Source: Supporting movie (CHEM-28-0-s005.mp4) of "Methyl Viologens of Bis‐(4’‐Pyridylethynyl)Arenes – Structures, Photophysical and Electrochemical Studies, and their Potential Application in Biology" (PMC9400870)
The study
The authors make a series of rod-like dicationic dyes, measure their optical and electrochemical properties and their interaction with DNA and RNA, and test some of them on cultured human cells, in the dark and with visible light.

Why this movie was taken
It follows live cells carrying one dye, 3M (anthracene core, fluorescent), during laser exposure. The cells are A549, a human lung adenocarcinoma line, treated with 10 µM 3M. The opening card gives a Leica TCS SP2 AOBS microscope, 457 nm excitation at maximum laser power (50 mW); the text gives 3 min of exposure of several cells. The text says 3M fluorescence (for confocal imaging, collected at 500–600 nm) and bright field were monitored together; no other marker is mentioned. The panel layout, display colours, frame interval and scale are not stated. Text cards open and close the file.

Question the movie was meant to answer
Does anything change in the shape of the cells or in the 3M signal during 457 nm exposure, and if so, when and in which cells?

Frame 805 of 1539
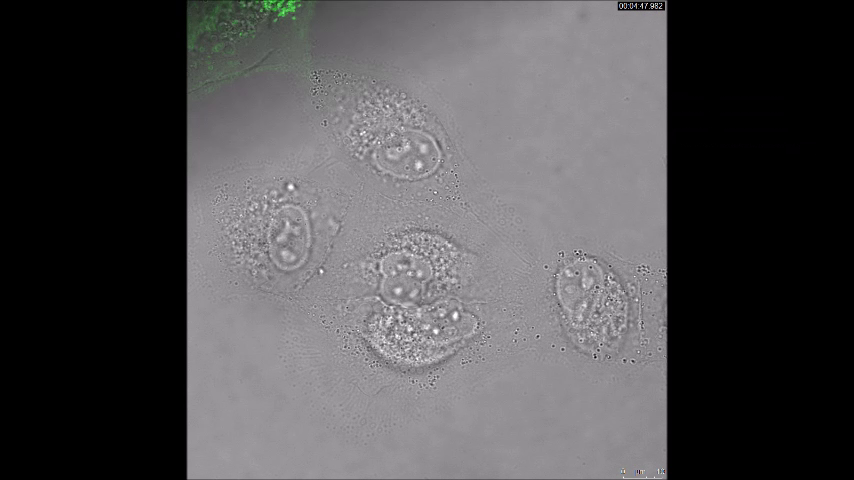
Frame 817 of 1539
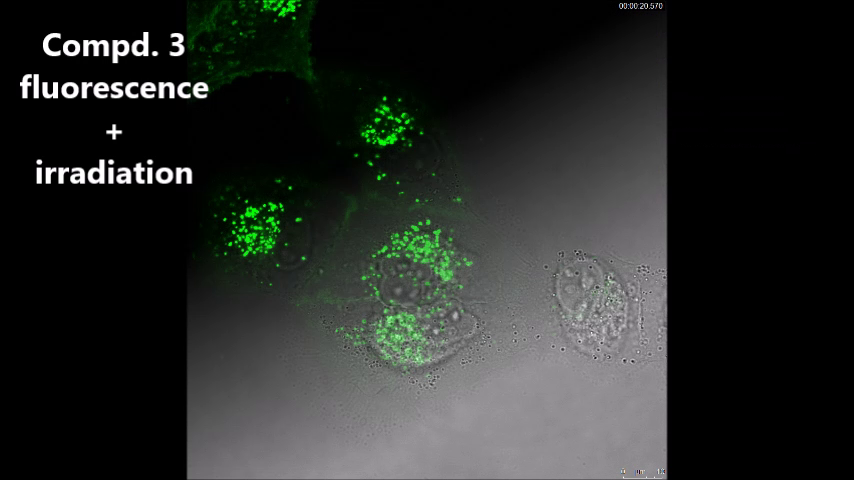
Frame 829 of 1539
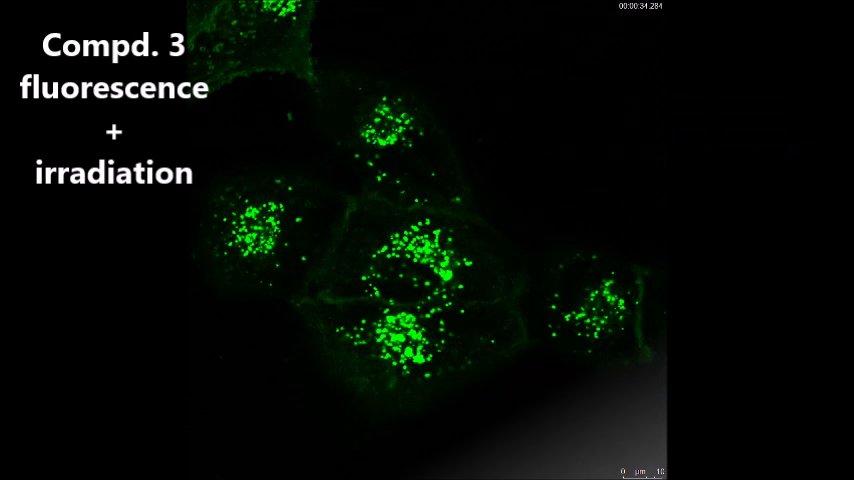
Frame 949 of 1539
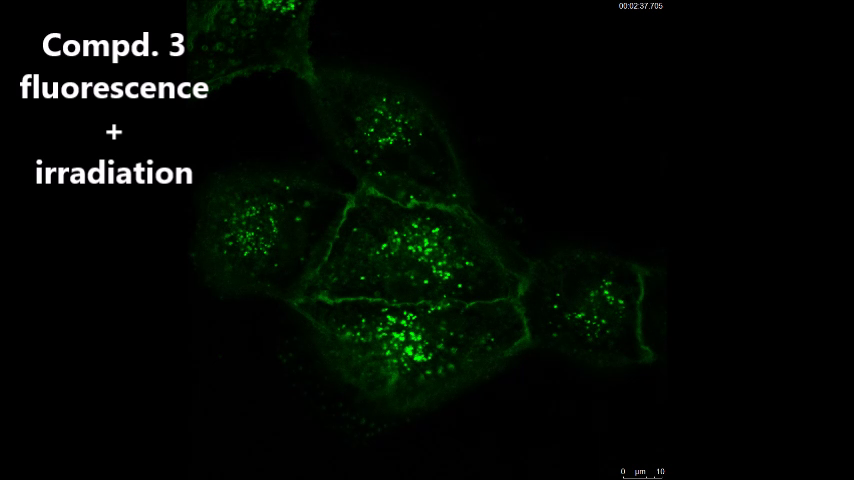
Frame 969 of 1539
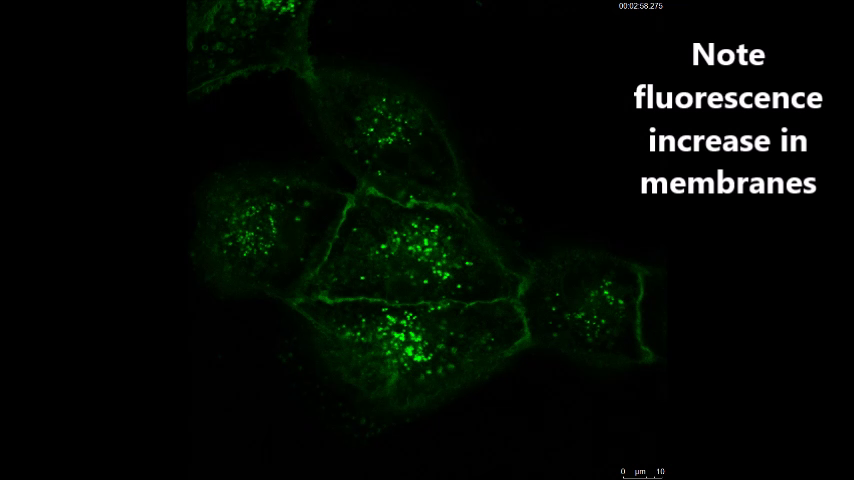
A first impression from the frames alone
3M signal rises at the plasma membrane while vesicle signal falls, starting before the large blebs. Seen: vesicle spots dim from about 41 s or earlier. From about 1 min 10 s the borders of the central pair brighten, about 1.8 to 2.8 times by 2 min 38 s, and free margins roughly double. Large blebs appear only from about 1 min 43 s. The movie's caption reports a membrane increase, but not its order relative to vesicle loss, nuclear sharpening and blebbing. Bleaching alone cannot raise signal. Inference: light-damaged endolysosomes release dye that binds the plasma membrane and may carry the photodamage there, a relay in two steps. Alternatively, membrane-bound 3M brightens as lipids oxidise or membrane potential collapses, with no dye moving. The gain appears in a band about 4 µm wide and starts before contacts look steeper in bright field, so geometry alone is unlikely to explain it.

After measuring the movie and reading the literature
Blue light shifts dye signal toward cell edges
In five neighbouring lung cancer cells loaded with the dye 3M and lit with blue laser light, the lysosome-like spots dim while cell borders, and more weakly the cell body and nuclear areas, brighten over about two minutes; whether dye actually moves between them was not tested.

The deciding tests for dye movement cannot be run on this file, and the one dose test that could be run gave no clear support. What is solid is the pair of opposite changes.

3M sits in lysosome-like spots of A549 cells (Figure 14). Under 457 nm light the spots dim in 6 of 6 cells, to 0.47-0.70 of their start by 158 s in the five central cells. Borders brighten at 9 of 9 places measured on those five cells, 1.3-2.4 times at the peak, and not at the corner cell. Contacts also narrow, so peak gain overstates it; averaged over 25 pixels the gain is 1.1-1.8 times. Nuclear areas and vesicle-free interior brighten in 5 of 5 central cells too, which the first reading missed.

The order is clear for vesicles against borders: the fastest border rise comes later at 9 of 9 borders and the half-time is later in 8 of 9. Against blebbing it is weaker. Only one cell has a large bleb that can be timed, first discernible at about 95-102 s, with slight contrast changes from 68-82 s. Central contacts pass +20% before this (5 of 9 borders, 75-89 s); the other four do so at or after it.

Does dye move? Leakage from light-damaged lysosomes fits the delay and the spread over several compartments. But the left and right cells lose the most vesicle signal and show the weakest border gains, fractional loss does not correlate with gain, and only 3 of 5 cells keep more total signal than the corner cell. My first mass balance (0.77) was biased; the corrected interior gain is 0.10-0.42 of the loss, borders largely excluded. Spots fade gradually, as in bleaching. I put leakage at about 45%, brightening of dye already in place at 30%, and geometry at 20%. Nothing tests whether moved dye causes the blebs.

The movie already captions the membrane increase and blebbing; the article passages found report only shrinking and blebbing. Light-driven escape of punctate dyes with blebbing is known (PMC3056768), as is relocation to mitochondria (PMC9965410) and diffuse spread (PMC11050357). What remains new is a time course of border gain for this dye, in one field without repeats: a modest new case of a known kind.

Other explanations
(1) Local brightening of 3M already in membranes and nuclei while vesicles simply bleach: about 30%. For: 3M emission depends on its binding partner; membrane signal present at 41 s; gradual fading; no link between fractional vesicle loss and border gain. Against: delayed order at 9 of 9 borders, many compartments at once. Not excluded. (2) Geometry or focus from cell rounding: about 20% as main cause, a sure contributor. For: border narrowing; nuclei sharpen over the same minutes. Against: band means rise in 9 of 9; right-cell edge gains with little width change; substrate-fibre contrast follows only mean light level (1.18 v 1.16); lateral shift up to 1.5 px. (3) Display gain or encoding: about 3%; corner cell falls and background stays 0-1. (4) Dye from the medium: about 2%; Methods replace the medium after loading.

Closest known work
Nearest: PMC3056768 (opened by passages): TMR-TAT leaves endosomes under light and spreads through the cell and nucleoli with blebbing and shrinkage; dye at the plasma membrane alone is enough for blebbing. Same: light, punctate dye spreading, blebbing. Differs: peptide dye, seconds not minutes, no measured border gain in those passages. Left as new: the time-resolved border gain with vesicle dimming for 3M, in one field. PMC9965410 (opened by passages): cationic dyes released from lysosomes by light, relocated to mitochondria. PMC11050357 (opened by passages): TPPS2a punctate to diffuse under light, attributed to endolysosome rupture. PMC9543662 (opened by passages): overlapping field, A549, 457 nm full power, related dyes, blebbing and 'inner and outer membrane disintegration' in 1-3 min, some bleaching; its figures and movie were not opened. PMC9696974: pyrenes under UV, swelling and blebbing. PMC7793540: review, plasma-membrane and endosomal photosensitizer pools act separately. PMC8616321: lysosomal acridine dyes, blebbing under light. The last three also opened by passages. PMC10254923 (opened by passages): related dyes in lysosomes, no irradiation series found.

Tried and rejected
Mass balance as proof of transfer: rejected; the 0.77 of a check is biased by pixel choice and spot movement, and totals exceed the bleaching guide in 3 of 5 cells only. Dose link: fractional vesicle loss v border gain not correlated. Geometry as sole cause: rejected by band means, kept as contributor. Stage drift: fibre contrast and shift. Sudden rupture: not found. Border-only effect: rejected. Field-wide gain: rejected by corner cell and background. Bleb timing across cells: only 1 of 5 scorable. The untreated segment keeps constant bright-field texture within 1%, a control for shape, not dye. The corner cell is a single imperfect bleaching reference: it starts with more diffuse signal and is cut by the frame. Time before 41 s was not measured.

